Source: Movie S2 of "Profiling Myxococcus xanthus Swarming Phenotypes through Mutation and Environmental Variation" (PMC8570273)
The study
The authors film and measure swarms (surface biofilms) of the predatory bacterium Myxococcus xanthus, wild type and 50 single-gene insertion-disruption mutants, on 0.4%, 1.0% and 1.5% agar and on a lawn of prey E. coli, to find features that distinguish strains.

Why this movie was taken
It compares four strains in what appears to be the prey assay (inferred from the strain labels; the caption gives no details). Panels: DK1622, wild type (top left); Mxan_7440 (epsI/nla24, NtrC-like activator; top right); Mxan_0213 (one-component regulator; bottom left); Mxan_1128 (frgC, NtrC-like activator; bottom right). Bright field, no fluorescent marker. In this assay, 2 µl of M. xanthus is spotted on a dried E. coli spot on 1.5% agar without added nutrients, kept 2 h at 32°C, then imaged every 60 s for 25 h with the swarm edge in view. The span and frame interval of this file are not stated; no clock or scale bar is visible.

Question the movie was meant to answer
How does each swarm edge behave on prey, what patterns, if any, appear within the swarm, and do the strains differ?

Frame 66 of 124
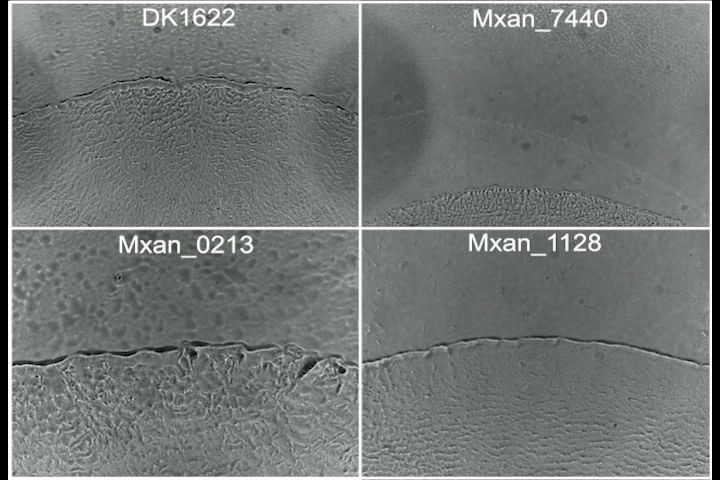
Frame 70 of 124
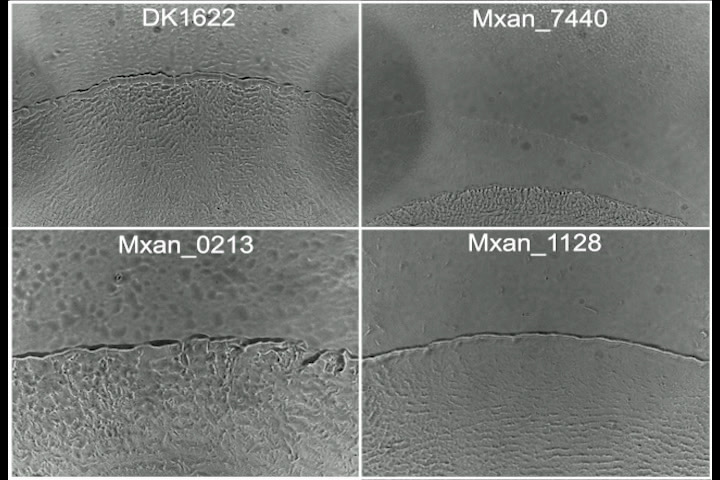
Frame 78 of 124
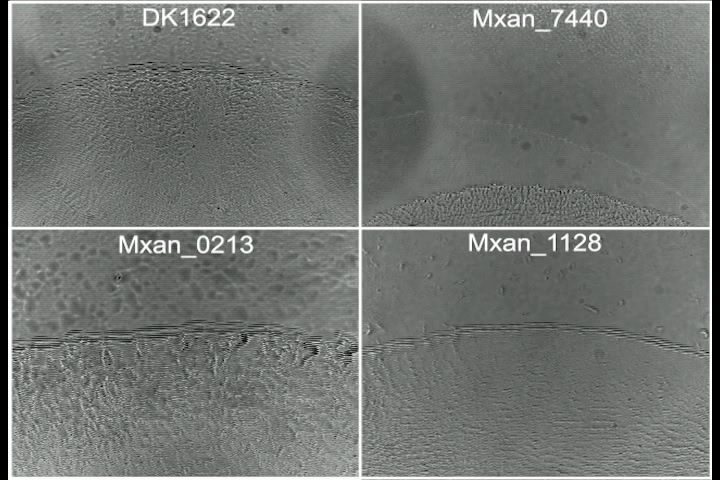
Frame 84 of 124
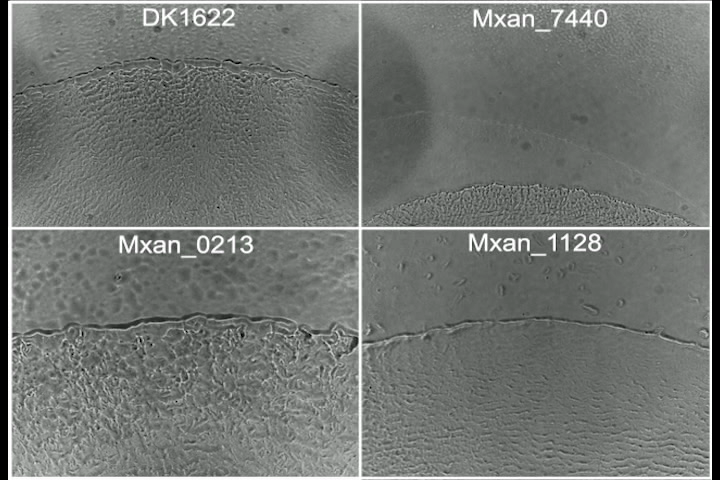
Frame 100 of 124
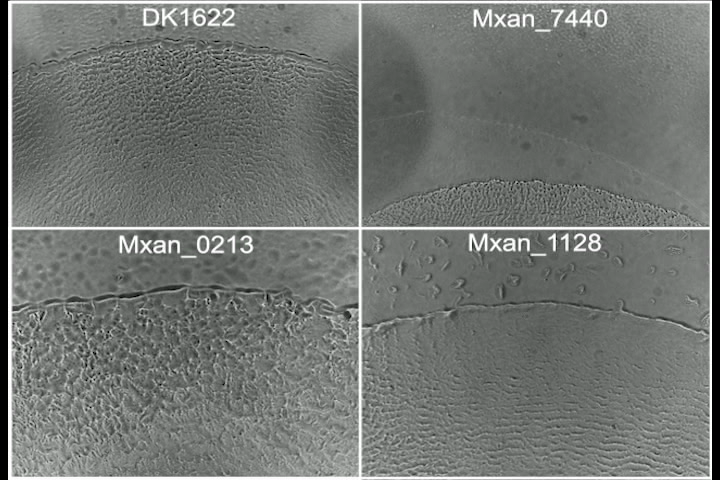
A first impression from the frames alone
Discrete lens-shaped bodies nucleate and grow in the lawn of one strain only, before contact. Seen: from about frame 66 slender marks become visible in the initially plain lawn, first mostly near the flanks and not far from the rim. They stay in place, multiply and grow into lens- or rod-shaped outlines by frames 100-121. Nothing comparable appears in the other three lawns, including wild type, whose front advances about as fast. Established: Myxococcus cells and cell debris can promote struvite and related mineral precipitation, and ammonium from protein digestion favours it. Inference: these are probably crystals forming in an ammonium- or phosphate-rich halo ahead of the predator, so chemistry is changing beyond contact. Uneven plate drying, or prey or contaminant microcolonies, are alternatives. The link to frgC is only a guess, since one swarm is shown.

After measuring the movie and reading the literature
Spots grow ahead of one bacterial swarm
In one filmed plate, about two dozen small lens-shaped spots swell at fixed places in the prey layer before the predatory swarm arrives; their timing showed no detectable dependence on distance from the swarm, and most of the few that could be followed after being overrun left no visible trace, so crystals made by a chemical halo are not supported, but what the spots are remains unknown.

What is missing comes first. The movie has no prey-only plate, no second Mxan_1128 swarm and no chemical or polarised-light test, and none can be obtained here. Cause, material and any link to frgC are therefore untested.

The observation itself is real in this one swarm. The lawn is plain for the first half of the movie. From about frame 61 marks appear at fixed positions, and 21 objects fill an area the rim never reached by frame 106. About two dozen bodies in all are first detected 18 to 95 pixels ahead of the rim. They grow and then slow, and some begin as thin lines. Drift is below a pixel.

Restriction to one strain is not established. The smooth Mxan_7440 lawn stays empty, and a pasted-in body is detected there. In the wild-type and Mxan_0213 lawns, textured from frame 1, the same detector also fires from frame 76. Their contrast does not rise and I see no similar bodies, so moving texture is likely, but not proved.

The first reader inferred crystals in an ammonium- or phosphate-rich halo. A halo creeping from the rim should trigger near bodies first. The raw data seem to agree (rho 0.59, n = 25), but late bodies close to the rim are overrun unseen. In 18 bodies free of that bias the relation is not detectable (rho 0.19, p 0.45), and three distance bands rise together, with a left-to-right gradient instead. A fast plate-wide signal would escape this test.

Crystals should tend to survive being overrun. In six of six close-ups the rim bulges or hooks at the body, and body B shrinks from the touched end. Of five bodies testable behind the rim, four leave no pattern above chance by correlation; the fifth leaves an inverted one, and one of the four is slightly above chance by gain. The control is weak: only 3 of 24 dark specks stayed detectable under the swarm, 3 of the 4 strong ones. Masking or dissolution of crystals is possible.

My ranking is soft colony-like growths (42%), blisters or cracks of the prey film (28%), crystals (22%). The magnesium and phosphate in the plate keep crystals chemically possible.

The paper text I read does not mention the bodies. Its Fig. 6 panel resembles frames 102-106 by eye but shows a smooth lawn. The nearest paper opened shows Myxococcus invading pre-grown prey microcolonies; late appearance in a plain lawn is the remainder. Interest is modest.

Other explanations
(1) Blisters, wrinkles or cracks of the drying or rehydrating prey film, about 28%. For: thin-line starts (D), onset across the whole view with a left-to-right gradient, uneven lawns in two other panels from frame 1, erased when overrun. Against: slow growth over tens of frames, late start. (2) Struvite or similar crystals, about 22%. For: plates contain 8 mM MgSO4 and 1 mM KH2PO4; protein digestion can release ammonium (established); lens and rod outlines. Against: no trace above chance in 4 of 5 followed bodies, rim deforms and B erodes at contact. Masking by the swarm or dissolution keeps it alive. (3) Plaque-like holes and other, about 6%: non-growing lawn and darker interiors disfavour holes. (4) Focus, drift or compression artefact, about 2%: discrete bodies that interact with the rim. Cutting across these: a halo spreading slowly from the rim, about 10%. The raw onset-distance correlation supports it (rho 0.59, p 0.002, n = 25), but is expected from censoring, because late bodies close to the rim are overrun unseen; in 18 uncensored bodies rho is 0.19, p 0.45, and the band nearest the rim does not lead (2.8, 5.3, 3.2% far to near at frame 76). With n = 18 a weak dependence could be missed, and a fast plate-wide signal is not excluded. An frgC effect, about 5%: one swarm, untestable here.

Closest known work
Nearest: PMC8460266 (opened, passages): Myxococcus invades and kills E. coli microcolonies. Same: predators enter discrete prey clusters. Different: those microcolonies were grown deliberately for 6 h before imaging. What is left as new: late appearance of discrete bodies in an apparently uniform lawn before contact, in one plate and of unknown identity. PMC4664638 (opened, passages): colonies in agar are lenticular; no predator. PMC9145468 (opened, passages): struvite formed by Streptomyces, solid-medium plates kept 15 days; no predation. PMC3459850 (opened, passages): M. xanthus rippling on E. coli; no match for crystal or microcolony. PMC10849154 (opened): no match for struvite, crystal, mineral, distance, ammoni. Myxococcus-induced struvite is recalled from older literature; three searches did not return it, so it is a lead only.

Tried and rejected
First rim tracker locked on to the panel border; its distances were discarded and redone with a seeded tracker whose apex runs smoothly from 146 to 47 px. Naive onset-distance correlation rejected as censored. Template matching of Movie S1 against DK1622 gave 0.38-0.50, inconclusive because panel scaling differs. The change detector also fires in DK1622 and Mxan_0213 lawns, so it cannot show that bodies are absent there. The persistence control succeeded for only 3 of 24 automatic specks (3 of 4 strong ones), so it is treated as weak. Bodies B and J were not cleared by the rim, so no fate is claimed for them beyond what is seen.

